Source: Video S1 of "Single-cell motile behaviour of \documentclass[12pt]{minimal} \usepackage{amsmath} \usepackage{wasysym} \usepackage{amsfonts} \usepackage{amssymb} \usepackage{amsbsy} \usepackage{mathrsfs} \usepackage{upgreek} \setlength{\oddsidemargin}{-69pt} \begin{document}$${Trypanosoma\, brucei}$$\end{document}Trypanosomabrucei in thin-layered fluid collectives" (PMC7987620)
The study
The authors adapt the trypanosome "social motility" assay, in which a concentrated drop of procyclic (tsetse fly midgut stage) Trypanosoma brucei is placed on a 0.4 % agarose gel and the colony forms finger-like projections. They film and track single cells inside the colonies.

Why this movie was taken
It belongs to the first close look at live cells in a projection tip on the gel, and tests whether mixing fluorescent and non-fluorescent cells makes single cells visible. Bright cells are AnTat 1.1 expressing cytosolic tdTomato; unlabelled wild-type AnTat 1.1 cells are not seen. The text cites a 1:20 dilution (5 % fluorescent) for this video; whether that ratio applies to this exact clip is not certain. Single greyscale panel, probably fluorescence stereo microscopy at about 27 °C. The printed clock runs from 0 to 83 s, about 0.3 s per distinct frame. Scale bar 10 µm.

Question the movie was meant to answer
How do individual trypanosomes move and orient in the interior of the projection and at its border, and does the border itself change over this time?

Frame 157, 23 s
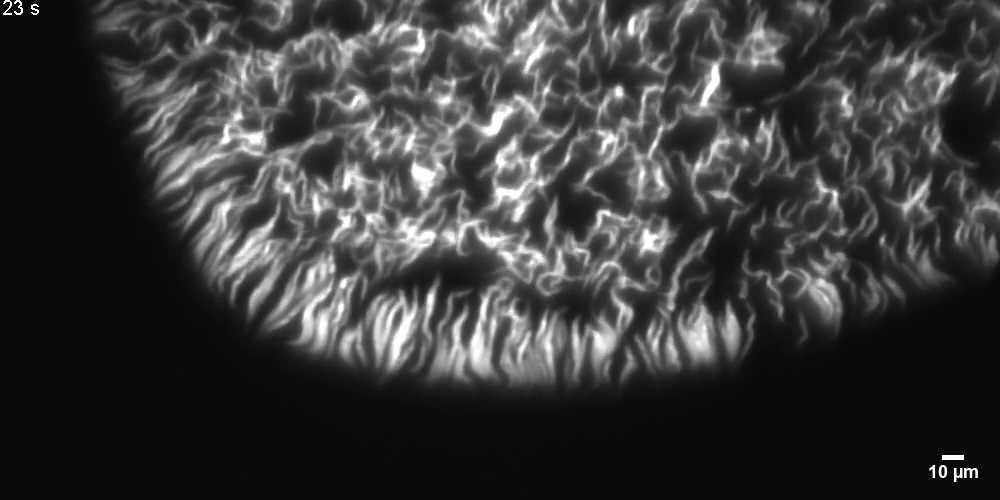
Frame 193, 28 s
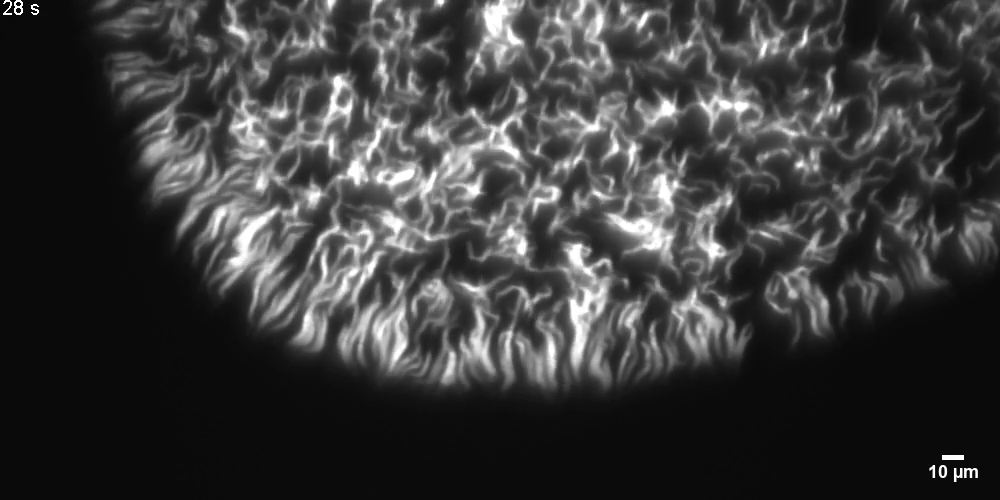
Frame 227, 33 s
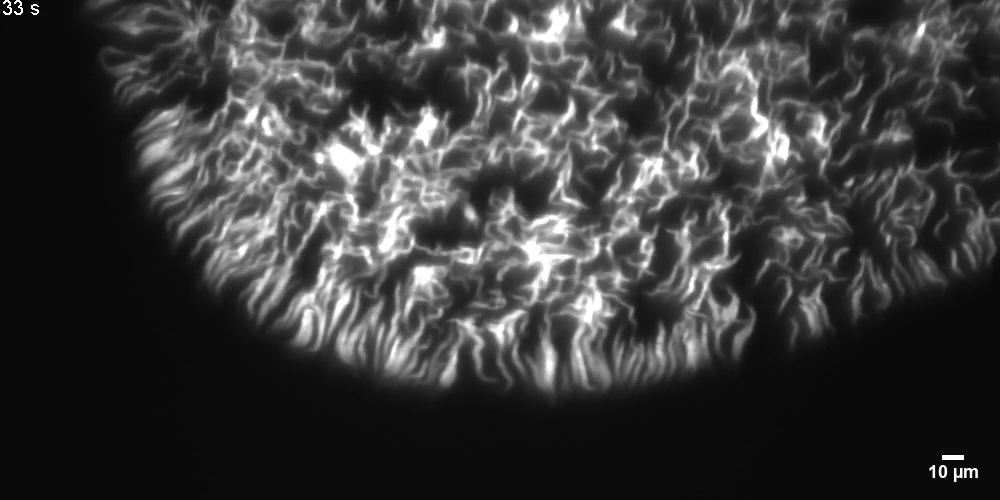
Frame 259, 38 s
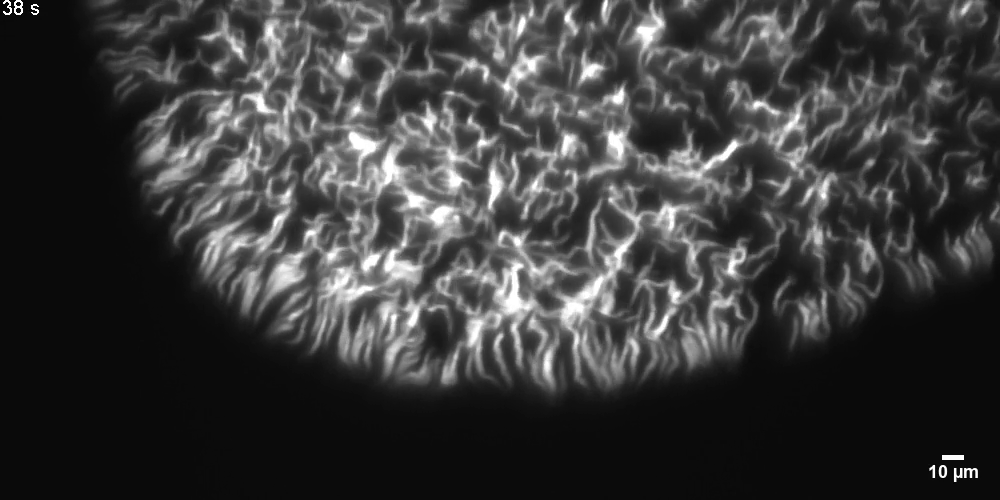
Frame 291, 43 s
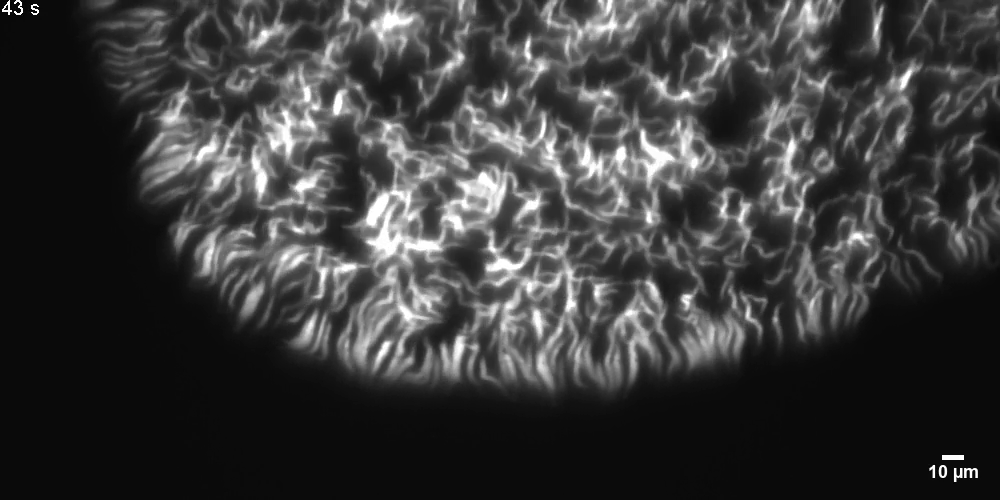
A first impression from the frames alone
A depleted layer repeatedly separates the ordered border from the interior. Seen: a dark band bounded outward by the inner ends of palisade cells and inward by a tangled row lying partly parallel to the edge at 21-23 s. Parts reappear at 26-28 s and again near 81 s, then refill. Established: self-propelled particles often accumulate at boundaries. Inference: capture by the border could drain a neighbouring layer faster than the interior resupplies it, or the perpendicular palisade may reflect arriving cells into a parallel row. The recurrence suggests a possible capture-and-resupply cycle, which the background does not mention.

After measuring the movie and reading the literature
Dark band behind the border: a passing patch
One clear dark band opened for some seconds behind the row of parasites lined up at the colony edge, with two short, weaker dips later, but strips deeper in the colony darkened about as often and as deeply, so it is not a special layer of the border.

At the tip of a trypanosome colony, cells reaching the fluid border stop, point outward and stand side by side like a palisade. The first reader saw a dark strip behind this row and proposed that the border repeatedly captures cells from it, or reflects arrivals into a parallel row.

Three needed tests could not be run: following cells across the strip, seeing the unlabelled cells, and repeating the measurement in a second densely labelled tip. Everything below is one movie of one tip.

Of the three times cited, one holds. At 15-24 s dark patches open and merge behind the palisade: 44 µm from the edge, brightness falls to 0.68-0.78 of its average between frames 128 and 157, while the palisade is at 1.2-1.3 and the zone at 62 µm at 1.1-1.3. At 28 s the remaining dark patch is centred deeper, at 56 µm. At 81 s the strip is brighter than average (1.31), with dark patches further in.

The strip does darken again, at times the reader did not cite: briefly at 45 s (0.78) and 55 s (0.72). That makes three episodes below 0.8 at 46 µm. Strips from 58 to 90 µm have one to four each, with minima of 0.58-0.74 versus 0.65. The long-term mean dips only about 5 %, and no period appears up to 25 s. The reader's own refutation test, depletion no more frequent than in interior strips, is therefore met within these small counts. Only one of three artificial dimmings was found as a new dip, and one was missed, so a faint effect could be overlooked.

Some results go the reader's way. Palisade and strip brightness move oppositely (r about -0.3, shift p about 0.02), which 8 of 8 equally spaced interior pairs do not. By one count, sharp dips below 0.75 are three near the border versus one or two deeper. But the palisade was clearly raised in only one of three dark episodes, the link fades at 46-50 µm without the main event, and one of four sectors is positive at 46 µm. Parallel alignment was high at frame 143 only.

Dark may mean unlabelled cells rather than empty fluid: the paper describes a tightly packed layer, and a sister movie's phase image shows no textural dip.

The paper reports border stopping, alignment and return; its Fig. 2 shows no continuous dark band. Outward-facing accumulation of trapped swimmers is known. Conclusion: real, transient dark patches beside a known palisade, not a distinct border layer; the cause is untested.

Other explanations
1. Local capture by the border draining the neighbouring strip (about 15 %). For: the anticorrelation above; during the 15-30 s episode palisade brightness is 1.16 (1 of 3 episodes clearly raised); summed brightness over 5-74 µm stays 1.03-1.09 at 18-22 s. Against: in the 45 s and 55 s episodes (2 of 3) the palisade is 0.99, though it rose from 0.91 and 0.89 in the 5 s before, which is mildly in favour; at 18 versus 46 µm 1 of 4 sectors is positive (+0.20); without 13-27 s r is -0.15 (p 0.19) at 46 µm and -0.10 (p 0.39) at 50 µm. The palisade was bright (1.14-1.20) at 6-14 s with the layer at 0.94-1.00. Pairs were chosen post hoc. Mechanism untested.

2. Periodic capture-and-resupply cycle (<4 %). Against: 3 irregular episodes, no autocorrelation peak from 5 to 25 s. Periods over about 40 s cannot be excluded.

3. Reflection into a parallel row (<5 %). For: at frame 143 the orientation index at 56 µm is +0.35, above its 95th percentile (+0.32). Against: at 157, 193 and 541 it is +0.04 to +0.16 there, no stronger than deeper in.

4. Imaging artefact (<3 %). Against: no repeated frames, mean brightness steady within about 7 %, saturation <1 %, in-focus cells on both sides.

5. True cell-free fluid pocket: undecided in this channel; interior dark level 22-38 versus 10 outside may be haze.

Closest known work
Nearest: PMC7987620 (source, passages opened): same border stopping, alignment and return; no depleted layer mentioned.

PMC4792924 (passages opened): trapped self-propelled particles are densest along the perimeter and point outward; its depletion is at the origin after trap release, not behind the perimeter.

PMC5570225 (passages opened): tsetse trypanosomes enter synchronised clusters and reverse out; no density profile in passages read.

PMC11653114 (passages opened): colony shape metrics, assumes consistent monolayer density.

PMC9637202 (abstract opening only): boundary layers of defects in a confined active nematic.

Left as new: nothing established; only the untested palisade-layer anticorrelation. Seven searches found no report of such a strip.

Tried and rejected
My first wording, that the band did not come back in place, was too strong: two short dips at 45 s and 55 s do lie at 44-50 µm. Raw distance map: the contour follows border notches, kept only as a cross-check. Labelled-cell occupancy in movie 6: one run gave no numbers, a second mixed cells with phase texture; neither used. Void darkness as a test for unlabelled cells: undecidable because of haze. Texture in movie 6: no dip, but compression and overlaid tracks limit it. The left of the unwrapped image is stretched at depth, so statistics use the central 190 µm, mostly the central 100 µm; depths near 90 µm are least reliable.

